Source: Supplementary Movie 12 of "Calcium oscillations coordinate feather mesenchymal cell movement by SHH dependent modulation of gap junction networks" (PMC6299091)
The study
The authors use embryonic chicken dorsal skin, as explants, strips or dissociated cells, to ask which calcium channels are active in feather bud cells and how calcium relates to feather elongation.

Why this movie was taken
It is a drug test on dissociated skin mesenchymal cells in culture (probably stage H&H 35), loaded with the calcium dye Fura-2. High-KCl solution (100 mM in the related figure) depolarises the cells; 10 µM Nitrendipine blocks voltage-gated calcium channels. The caption says cells were pretreated with Nitrendipine before KCl; the times of solution changes are not given, and whether KCl is also given without the drug is unsure. Single panel. Pseudocolour shows the F350/F380 ratio, a readout of cytoplasmic calcium; the colour key is not in the frames, but warmer colours probably mean higher calcium. Imaged at 1 Hz, room temperature, 63x objective. Printed clock 00:00 to 16:56, read as min:s. Scale bar length not stated.

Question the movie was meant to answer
How does calcium in individual cells behave over time when KCl is applied with Nitrendipine, and do cells differ?

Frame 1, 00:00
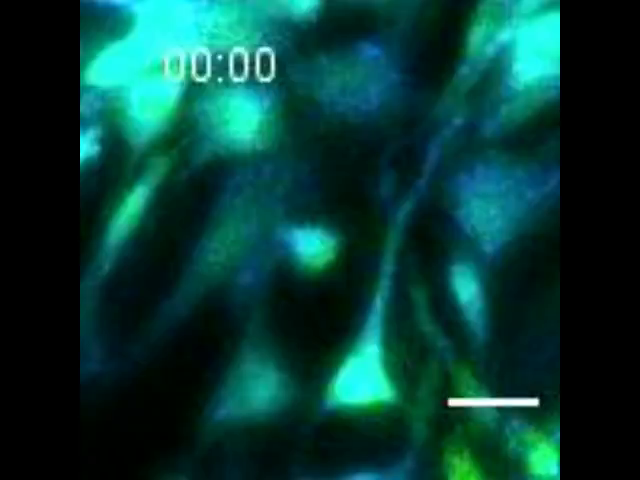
These are mesenchymal cells freed from embryonic chick dorsal skin, the dermal population that builds the feather bud core. They have spread into spindle and polygonal shapes that overlap in places, and one extends a single long, thin process from a triangular cell body. Cells like these normally keep cytoplasmic calcium near 100 nM, with pumps in the plasma membrane and endoplasmic reticulum working against a huge inward gradient. If a cell carries voltage-gated calcium channels, high KCl should depolarise its membrane, open them and let calcium in. Nitrendipine, a dihydropyridine, mainly blocks the L-type class, so a KCl response that it suppresses would point to those channels, while a rise that survives it would suggest incomplete block, other channels or store release.

At this first time point most cells probably sit near rest: their Fura-2 ratios fall in what appears to be the low to middle range, and no cell stands out at the warm end. Resting levels are not uniform, since a few cells at the field's edge, beyond the long-process cell, read somewhat higher than the flat, dim ones. Differences in brightness alone may reflect dye loading or cell thickness rather than calcium. One frame cannot show whether the drug is already present or whether any cell is spontaneously active.

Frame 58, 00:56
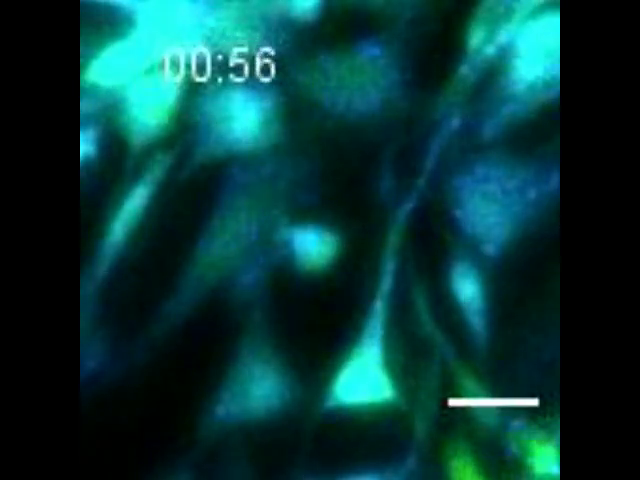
Most of the cells let their calcium settle before any stimulus is labelled. The Fura-2 ratio falls in the rounded cell next to the large bright cluster, the flat triangular cell and several others, steepest in the first 20 s and slower afterwards. The spindle cell and the compact mid-field cell keep sliding through the whole interval. The thin process of the long-process cell slips only slightly; its bright body is saturated in the display and cannot report small changes, although its dimmer rim falls too. The broad, dim cell beside the cluster and the upper cluster hold steady.

A fall over tens of seconds fits calcium pumps clearing the tail of a small rise that began before recording, perhaps from handling or solution change. Because so many cells share it, early dye bleaching or a shift in the whole preparation is a real alternative. Nitrendipine lowering a resting influx is also possible, but the time of drug addition is unknown. No cell shows the abrupt rise expected if KCl had opened unblocked channels, so this stretch is probably still baseline, although a fully blocked response would look similar.

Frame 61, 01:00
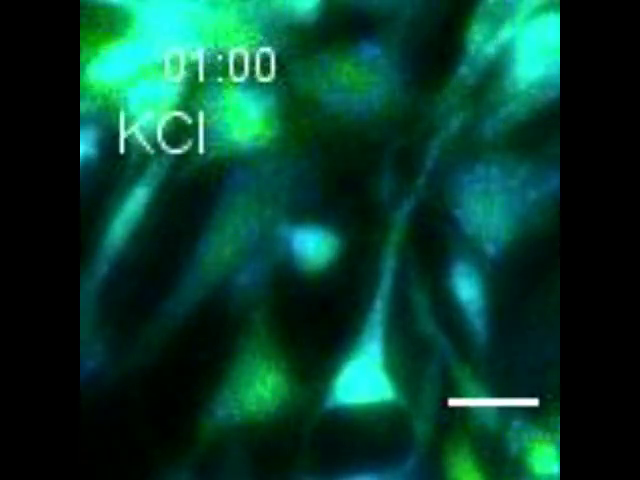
KCl has now reached the cells, and many of them let calcium in within about two seconds. At 00:58 they still look like baseline; by 01:00, as the KCl label appears, the Fura-2 ratio has jumped in the rounded cell beside the cluster, the flat triangular cell left of the long-process cell, parts of the cluster and the centre of the broad, dim cell. The flat cell beyond the long process, the slender cell at the field's edge near its far end, and the flat cell beside the compact one begin to rise as well. So abrupt an onset fits depolarisation opening voltage-gated channels, with influx outpacing the pumps.

The long-process cell, the compact mid-field cell, the spindle cell and the small oval cell show only a slight upward flicker. Dim cell-free areas share it, so stray light from the responders probably contributes and it is weak evidence of entry. These cells may lack enough channels, hold them inactivated, or respond later. Flow from the solution change could trigger mechanosensitive entry instead, but the large differences between cells argue against a uniform optical shift.

The label names only KCl, so this may be a drug-free reference pulse, making Nitrendipine a less likely cause of the earlier fall; if the drug is already present, its block is incomplete.

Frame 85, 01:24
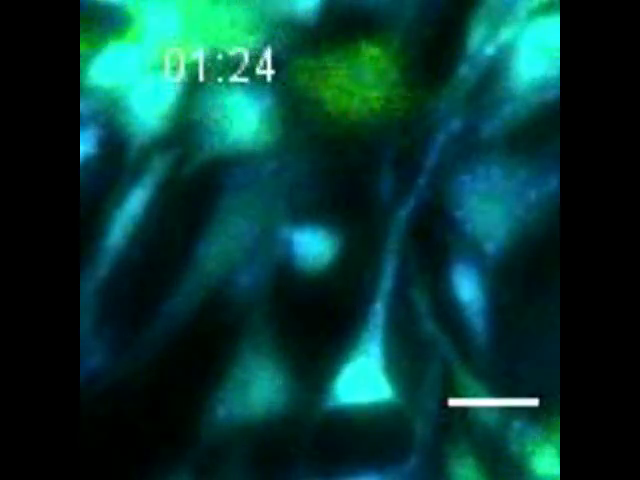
The responding cells complete a brief calcium transient and most clear it within about 15 s of its peak. The rounded cell, the flat triangular cell, the flat cell beyond the long process and the slender edge cell reach their highest Fura-2 ratios around 01:04 to 01:08, and the upper cluster stays high until about 01:12. The flat cell beside the compact one also fires, in its core, and is back near its starting ratio by about 01:20. The KCl label is last present at 01:08, and the cells then fall steadily, as expected if washout repolarises them, channels close, and membrane and endoplasmic reticulum pumps remove the load. Channel inactivation may contribute.

The broad, dim cell rises in two steps: it jumps with the others, pauses near 01:04, then climbs again from its centre to a peak around 01:08 to 01:12, and it is still well raised at 01:24. The second step may be store release amplifying the entry; slow clearance would explain the tail.

The small oval cell and the thin process of the long-process cell go the other way, dropping below their pre-KCl ratios from about 01:12, while the compact and spindle cells keep sliding. Depolarisation weakens the driving force for any standing calcium leak, so cells with few voltage-gated channels could lose calcium while responders gain it. The strong responses support a drug-free reference pulse, though they do not prove it.

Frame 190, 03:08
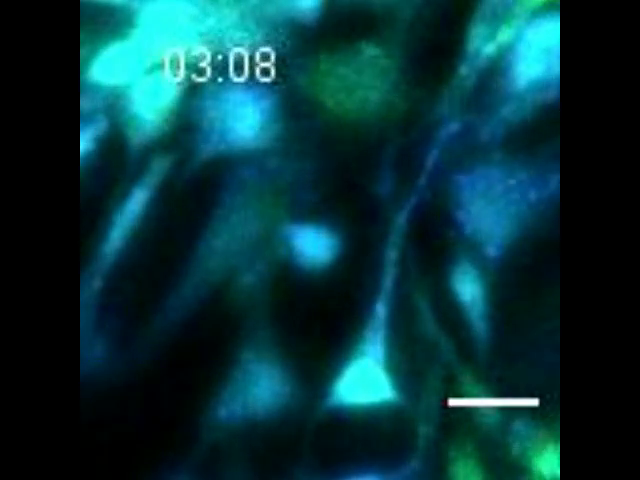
The responding cells finish clearing their calcium load and return toward rest, at clearly different rates. The rounded cell still holds some excess at 01:24, loses most of it by 01:42 and then only drifts down. The raised part of the cluster also recovers between about 01:42 and 02:00, while the flat triangular cell goes on easing lower in small steps. My earlier figure of 15 s therefore covered only the fast part of recovery.

The broad, dim cell unloads throughout and by 03:08 is close to its pre-KCl Fura-2 ratio, although still above the flat cells. Slow return of calcium from mitochondria, lingering influx or weak pumping could each explain this tail.

The small oval cell climbs back by about 02:00 from its dip, and the thin process of the long-process cell regains part of what it lost. That recovery fits repolarisation restoring the driving force for a resting leak. The compact cell and the cells at the far end of the long process instead slide lower, and this slow shared component may include bleaching. No cell fires a new transient, which suggests that these cells need a stimulus to admit calcium abruptly. Nitrendipine may be entering now, but nothing here shows it.

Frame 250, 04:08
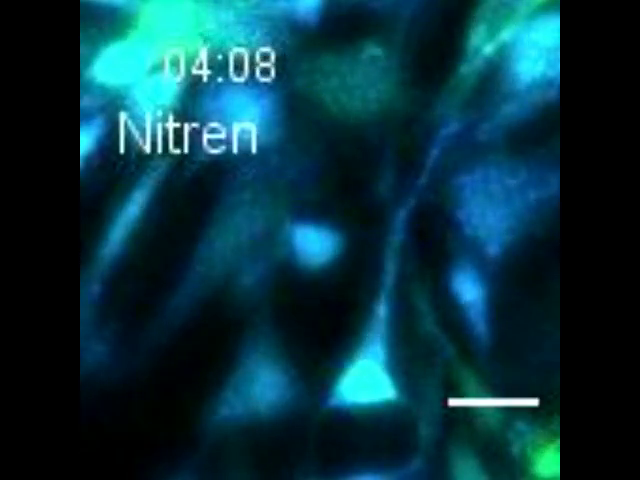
Nitrendipine is now in the bath, and after about half a minute most cells begin to lose calcium. The label appears at 03:10, after the first KCl pulse, which supports reading that pulse as a drug-free reference and makes incomplete block an unlikely explanation for it.

Until about 03:40 the Fura-2 ratios are nearly level, apart from the broad, dim cell, which is still unloading. From about 03:45 a decline spreads through many cells, fastest in the small oval cell and the flat cell beside the compact one, and also seen in the flat triangular cell, the flat cell beyond the long process and the rim of the long-process cell. Loss of a resting L-type influx could contribute. The oval cell, however, showed no KCl transient, so another leak, a solution effect or a background shift is equally possible.

Two places do the opposite: the upper part of the large cluster and a bright cell at the field's edge beyond the long-process cell body rise slowly from about 03:20 to 04:08. The drug therefore does not lower calcium everywhere, and a purely uniform optical shift is unlikely. Store release or a leak could feed these slow rises. Without depolarisation few L-type channels should be open, so this stretch cannot yet test the block.

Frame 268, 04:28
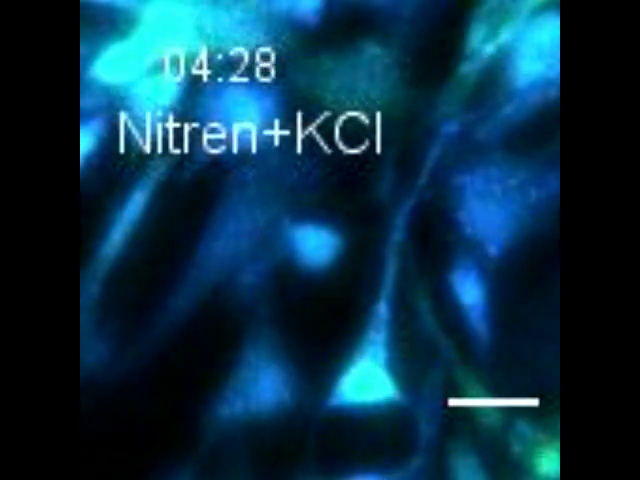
The depolarising stimulus is repeated with Nitrendipine on board, and this time the cells do not let calcium in. The Nitren+KCl label is up from 04:10, yet by 04:28 neither the rounded cell, the flat triangular cell, the cluster nor the broad, dim cell has jumped, although all responded within seconds of the first pulse. This suggests that L-type channels carried most or all of the earlier entry. Channel rundown or lingering inactivation could also abolish a second response, so recovery after drug washout would be needed to settle it.

Calcium instead falls across the field. The decline that had begun under Nitrendipine alone becomes several times steeper in the flat triangular cell, the flat cell beyond the long process, the spindle cell and the long process itself. The bright edge cell and the upper cluster reverse their slow rises and drop, while the compact cell falls less. With L-type entry blocked, depolarisation would weaken the driving force for leak while pumps keep working. CRAC channels are a candidate leak: in other cells they conduct at resting membrane potentials (PMC10758431), and the authors propose that depolarisation reduces their conductance. Because the fall is so widespread and started before KCl, a background shift may contribute.

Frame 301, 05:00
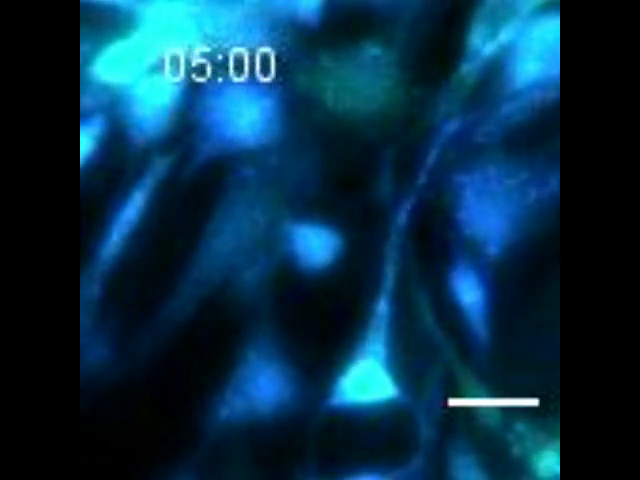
The cells pass through the end of the Nitrendipine plus KCl exposure without a calcium transient. The label is gone by 04:30, and through 05:00 the rounded cell, the flat triangular cell and the large cluster show no surge. The broad, dim cell also lacks both its fast jump and its later second step, so a merely delayed response is unlikely. Suppression of both steps suggests that the second one depended on L-type entry, although rundown remains possible.

Most cells instead keep losing calcium for a while after the label goes. The spindle cell, the flat triangular cell and the cells at the field's edge beyond the long-process cell body slide to their lowest Fura-2 ratios between about 04:45 and 05:00. The flat cell beside the compact one is the first to turn: it bottoms out near 04:32 and climbs, mostly after 04:44. If KCl is washing out, repolarisation would restore the driving force for leak, which fits the explanation for the dip. The staggered turning points suggest that cells differ in leak and clearance, or that solution exchange is uneven. The long-process and compact cells are close to their lowest values and change little.

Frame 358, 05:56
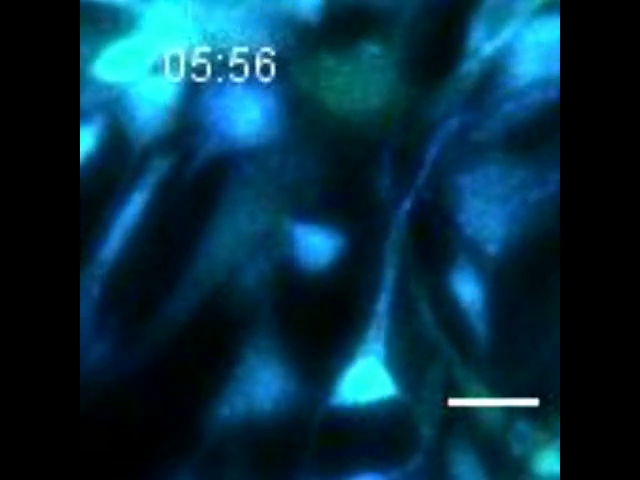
The cells recover calcium after the Nitrendipine plus KCl exposure, with no transient. The flat triangular cell, the flat cell beyond the long process, the small oval cell, the flat cell beside the compact one and the spindle cell all creep to higher Fura-2 ratios. The thin process and the dimmer rim of the long-process cell rise with them, so that cell shares the recovery even though its saturated bright body cannot show it. If KCl is washing out, restored driving force for leak explains a rise shared by KCl responders and non-responders better than renewed L-type entry alone would. A background shift reversing itself could exaggerate it.

The compact cell, the rounded cell and the cluster hardly move, and the bright edge cell beyond the long-process cell body stays at the lower level it reached after its large fall. The broad, dim cell also edges up a little, to a ratio below the one it had before the first pulse, so the slow tail of that response has evidently cleared. No stimulus is labelled, so recovery from the block remains untested.

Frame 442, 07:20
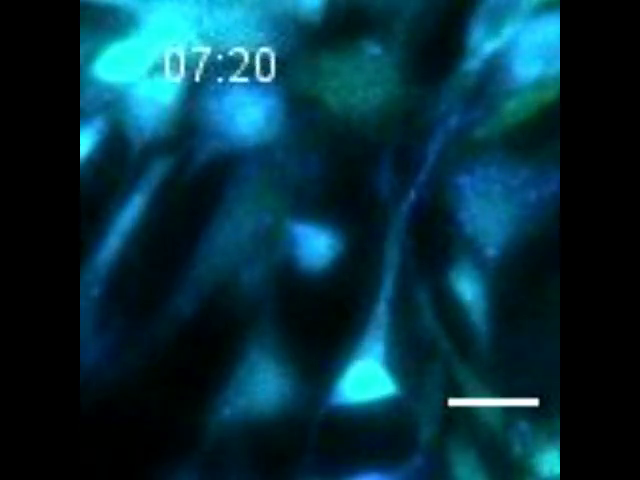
One cell now raises its calcium with no labelled stimulus. The slender cell at the field's edge, next to the far end of the long process, is dim and low at 06:46. Its Fura-2 ratio begins to rise about 06:50, is strongly raised by 06:52, peaks near 07:00 and is about half cleared by 07:20. Its neighbours do not follow, so a bath-wide depolarisation or a wave passing between cells is unlikely. IP3-driven release from the endoplasmic reticulum, refilled by store-operated entry, could produce such a rise even under L-type block. If Nitrendipine is washing out, spontaneous channel opening is equally possible, and this cell did answer the first KCl pulse. In human mesenchymal stem cells spontaneous oscillations involve IP3 receptors, store-operated and voltage-operated channels together (PMC4999807). This corrects my earlier suggestion that these cells need a stimulus to raise calcium abruptly.

Elsewhere the recovery from the dip finishes. The flat triangular cell, the flat cell beside the compact one, the spindle cell and the thin process of the long-process cell rise until about 06:30 to 06:40 and then level off, while the small oval cell keeps climbing and the rounded cell hardly moves. A plateau fits restored leak balanced by pumps better than steady bleaching.

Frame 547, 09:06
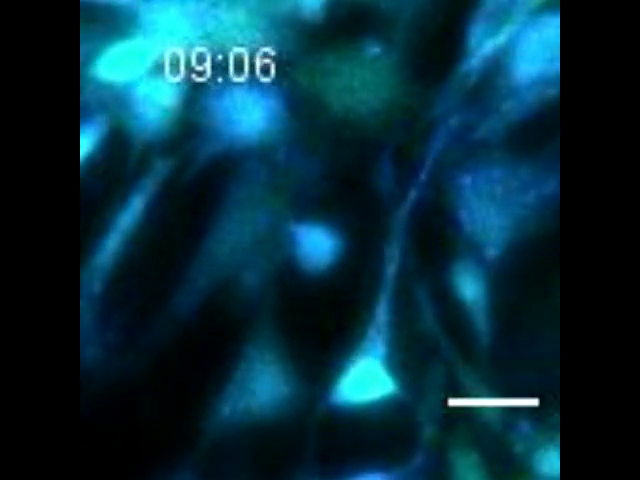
A second cell now fires a calcium transient with no stimulus labelled. The flat triangular cell, which responded to the first KCl pulse, is still low at 07:54; its Fura-2 ratio rises within about 8 s of 07:58, peaks between 08:04 and 08:14, is more than half cleared by 08:32 and is near its starting ratio by 09:06. The adjacent long process and the compact cell stay flat, so this is probably cell-autonomous rather than a bath effect. This cell can evidently admit calcium through KCl-sensitive channels, so spontaneous opening as Nitrendipine washes out would fit, but store release could produce the same pulse.

The slender cell at the field's edge meanwhile clears slowly. Its fall pauses around 07:30 to 07:55, with a small shoulder, and it returns to its starting ratio only near 08:45, so pumps needed about a minute and three quarters from the peak. The pause may reflect a second small release or continuing entry. Because the two cells fire about a minute apart with quiet cells between them, direct spread looks unlikely. The rounded cell and the cluster's lower lobe hold steady, with no sign of influx returning gradually.

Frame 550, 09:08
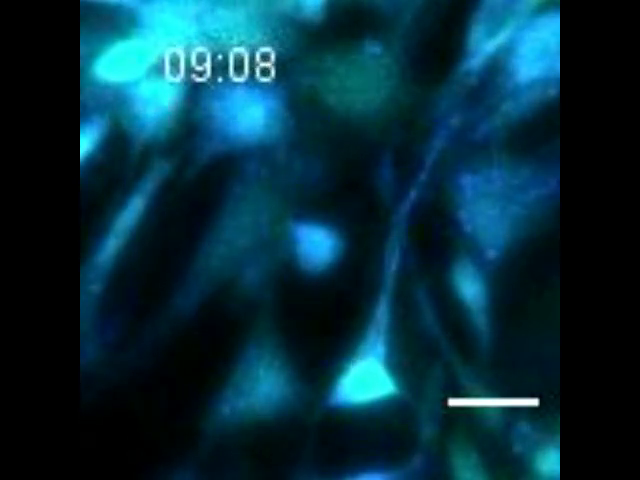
The cells hold their calcium steady over these two seconds, and none begins a new transient. The rounded cell's centre reads very slightly higher at 09:08, but its ratio does not jump. The change is small enough to be noise or a slight focus shift, so it is not evidence of calcium entry. During the first KCl pulse this same cell jumped within about two seconds, so an effective depolarisation would probably have shown here if its channels were available. No stimulus is labelled.

The flat triangular cell stays near the low Fura-2 ratio it reached after its spontaneous transient, so its pumps appear to be balancing any leak and it is not immediately firing again. The long-process, compact and spindle cells are also unchanged. This quiet moment cannot show whether Nitrendipine has washed out; that still needs another KCl challenge.

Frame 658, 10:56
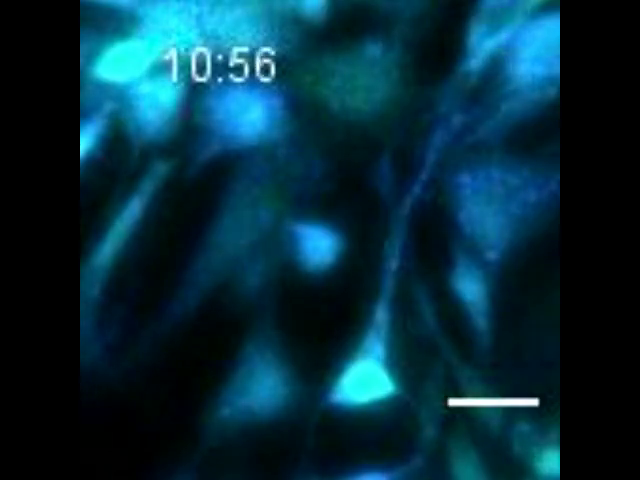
KCl alone is applied again, and the responding cells let calcium in once more. The label is up from 09:10 to 09:18; in its first frame the Fura-2 ratio has already jumped in the rounded cell, the flat triangular cell, the cluster, the broad, dim cell, the flat cell beyond the long process and, more weakly, the slender edge cell. They peak between about 09:12 and 09:18. Because these responses were absent under Nitrendipine plus KCl, their return supports a reversible L-type block and argues strongly against permanent rundown.

Recovery is incomplete: most cells rise roughly half as far as in the first pulse, so some drug may remain. Rundown is a weaker explanation, since in a companion recording of such cells four drug-free KCl pulses raise calcium almost equally. The broad, dim cell now only jumps, without its second step.

The small oval cell and the flat cell beside the compact one instead dip by about 09:22, as expected if depolarisation weakens a leak in cells with little voltage-gated entry. The flat cell did fire in the first pulse, so its channels are probably still blocked or its response is lost. The compact cell and long process flicker up slightly, then dip.

Pumps clear most of the load by 09:44, and the rounded and triangular cells settle by about 10:04. The cells then stay quiet to 10:56.

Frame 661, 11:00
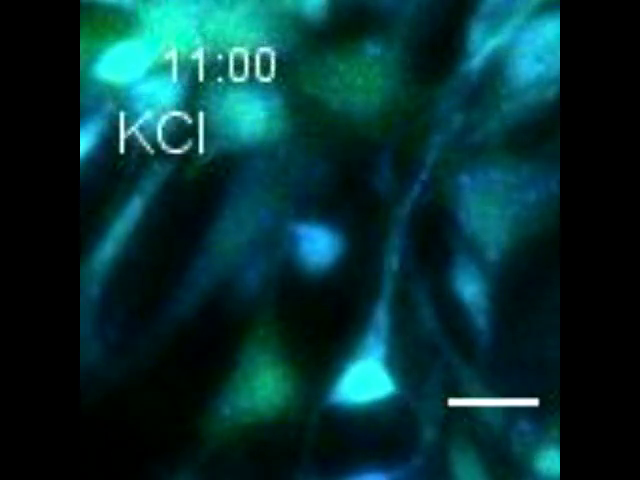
A further KCl pulse depolarises the cells, and the same responders let calcium in again. At 10:58 they are still near rest; by 11:00, as the label appears, the Fura-2 ratio has jumped in the rounded cell, the flat triangular cell, the cluster and the broad, dim cell, with a smaller rise in the flat cell beyond the long process and the slender edge cell. Both the onset within about two seconds and the set of cells match the pulse at 09:10, so L-type entry has not merely flickered back but is repeatable after the block.

The compact cell, the spindle cell, the small oval cell and the flat cell beside the compact one show only a slight upward flicker, as does the thin process of the long-process cell. Dim cell-free areas share it, so stray light or the solution change may cause much of it. Their lack of a clear response is reproducible for the compact, spindle, oval and long-process cells and probably reflects few available channels; the flat cell, which fired in the first pulse, is the exception.

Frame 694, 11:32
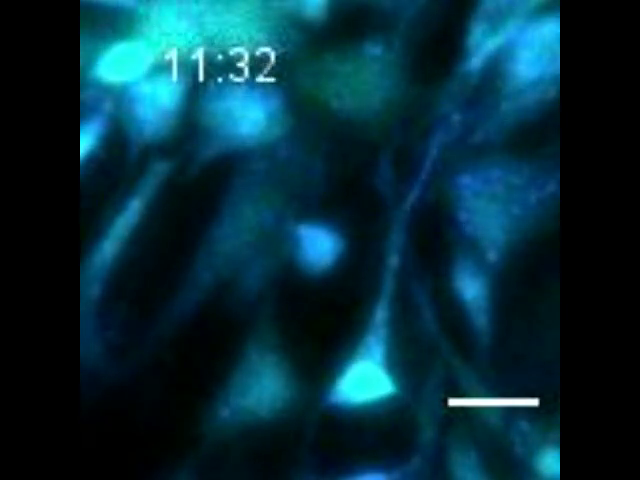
The responding cells complete a full calcium transient, so the L-type entry lost under Nitrendipine has substantially, though not completely, recovered. The flat triangular cell reaches its highest Fura-2 ratio near 11:02, the flat cell beyond the long process near 11:04, and the rounded cell and upper cluster near 11:06. In most of these cells the rise is about two thirds of that in the first pulse and larger than at 09:10, which fits Nitrendipine still leaving. The KCl label is last present at 11:08, and pumps then clear the load as channels close: the flat cell beyond the process settles by about 11:22, while the rounded and triangular cells are mostly cleared by 11:28 to 11:32.

The broad, dim cell peaks with the fast cells at 11:00 to 11:02 and is back near rest by about 11:18. Without the second step of the first pulse it clears quickly, so the long tail seen then probably came from that extra source, which may now be depleted or too weakly triggered.

The flat cell beside the compact one dips to its lowest ratio around 11:08 to 11:12 and recovers by 11:28; the small oval cell dips later, near 11:18. Such dips accompany every KCl exposure so far, with or without the drug, fitting a leak whose driving force weakens during depolarisation. The compact cell and the long process dip slightly.

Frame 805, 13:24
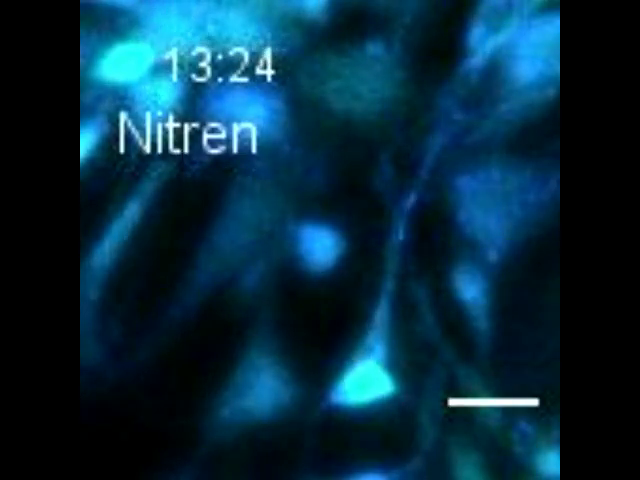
The responding cells finish clearing the calcium admitted by the last KCl pulse, and then Nitrendipine is applied a second time. The flat triangular cell and the upper cluster fall to lower Fura-2 ratios through about 12:10, and the rounded cell nearly settles by about 12:00. The earlier settling time of 11:28 to 11:32 therefore caught only the fast phase. This slow tail probably reflects pumps removing calcium that mitochondria or buffers release gradually. Most of it precedes the Nitrendipine label, up from 12:30, so the drug need not explain it.

Under the drug two small local rises occur. The bright cell and slender cell at the far end of the long process lift slightly around 12:40 to 12:50, and an edge cell beyond the long-process cell body rises between about 12:46 and 12:58 before clearing. Their neighbours do not follow, so these are probably small spontaneous events that do not need open L-type channels, although the block has not been tested at this moment. The cluster's lower lobe stays level.

From about 12:50 the spindle cell, the flat cell beside the compact one, the triangular cell and the small oval cell drift down a little, much less than during the first Nitrendipine exposure. As before, quiet resting cells cannot test the block without another depolarisation.

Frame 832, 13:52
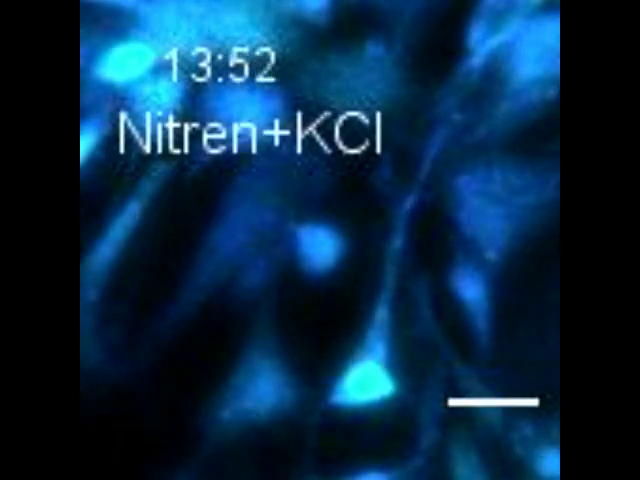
The cells meet the depolarising stimulus under Nitrendipine a second time and again fail to let calcium in. Twelve seconds after the Nitren+KCl label appears at 13:40, the rounded cell, flat triangular cell, cluster and broad, dim cell show no transient, although all had risen within about two seconds of both drug-free recovery pulses. Only a slight, one-frame flicker accompanies the label. Response, block, recovery and renewed block in the same cells make reversible L-type inhibition much likelier than rundown.

Calcium instead falls in almost every cell. Ratios are close to level until 13:38; the flat cell beside the compact one then drops from 13:40, and the small oval cell, the triangular cell, the flat cell beyond the long process, the spindle cell and the long process follow within a few seconds. The compact cell falls too, though less. Here the fall starts with KCl rather than with the drug, which ties it to depolarisation more clearly than the first exposure did. It includes cells that gain calcium when their channels are free, so the block may be unmasking a leak that both groups share. A companion recording supports such a leak: lanthanum, used as a CRAC inhibitor, lowers the resting ratio of these cells. A background shift could still enlarge the fall in dim cells.

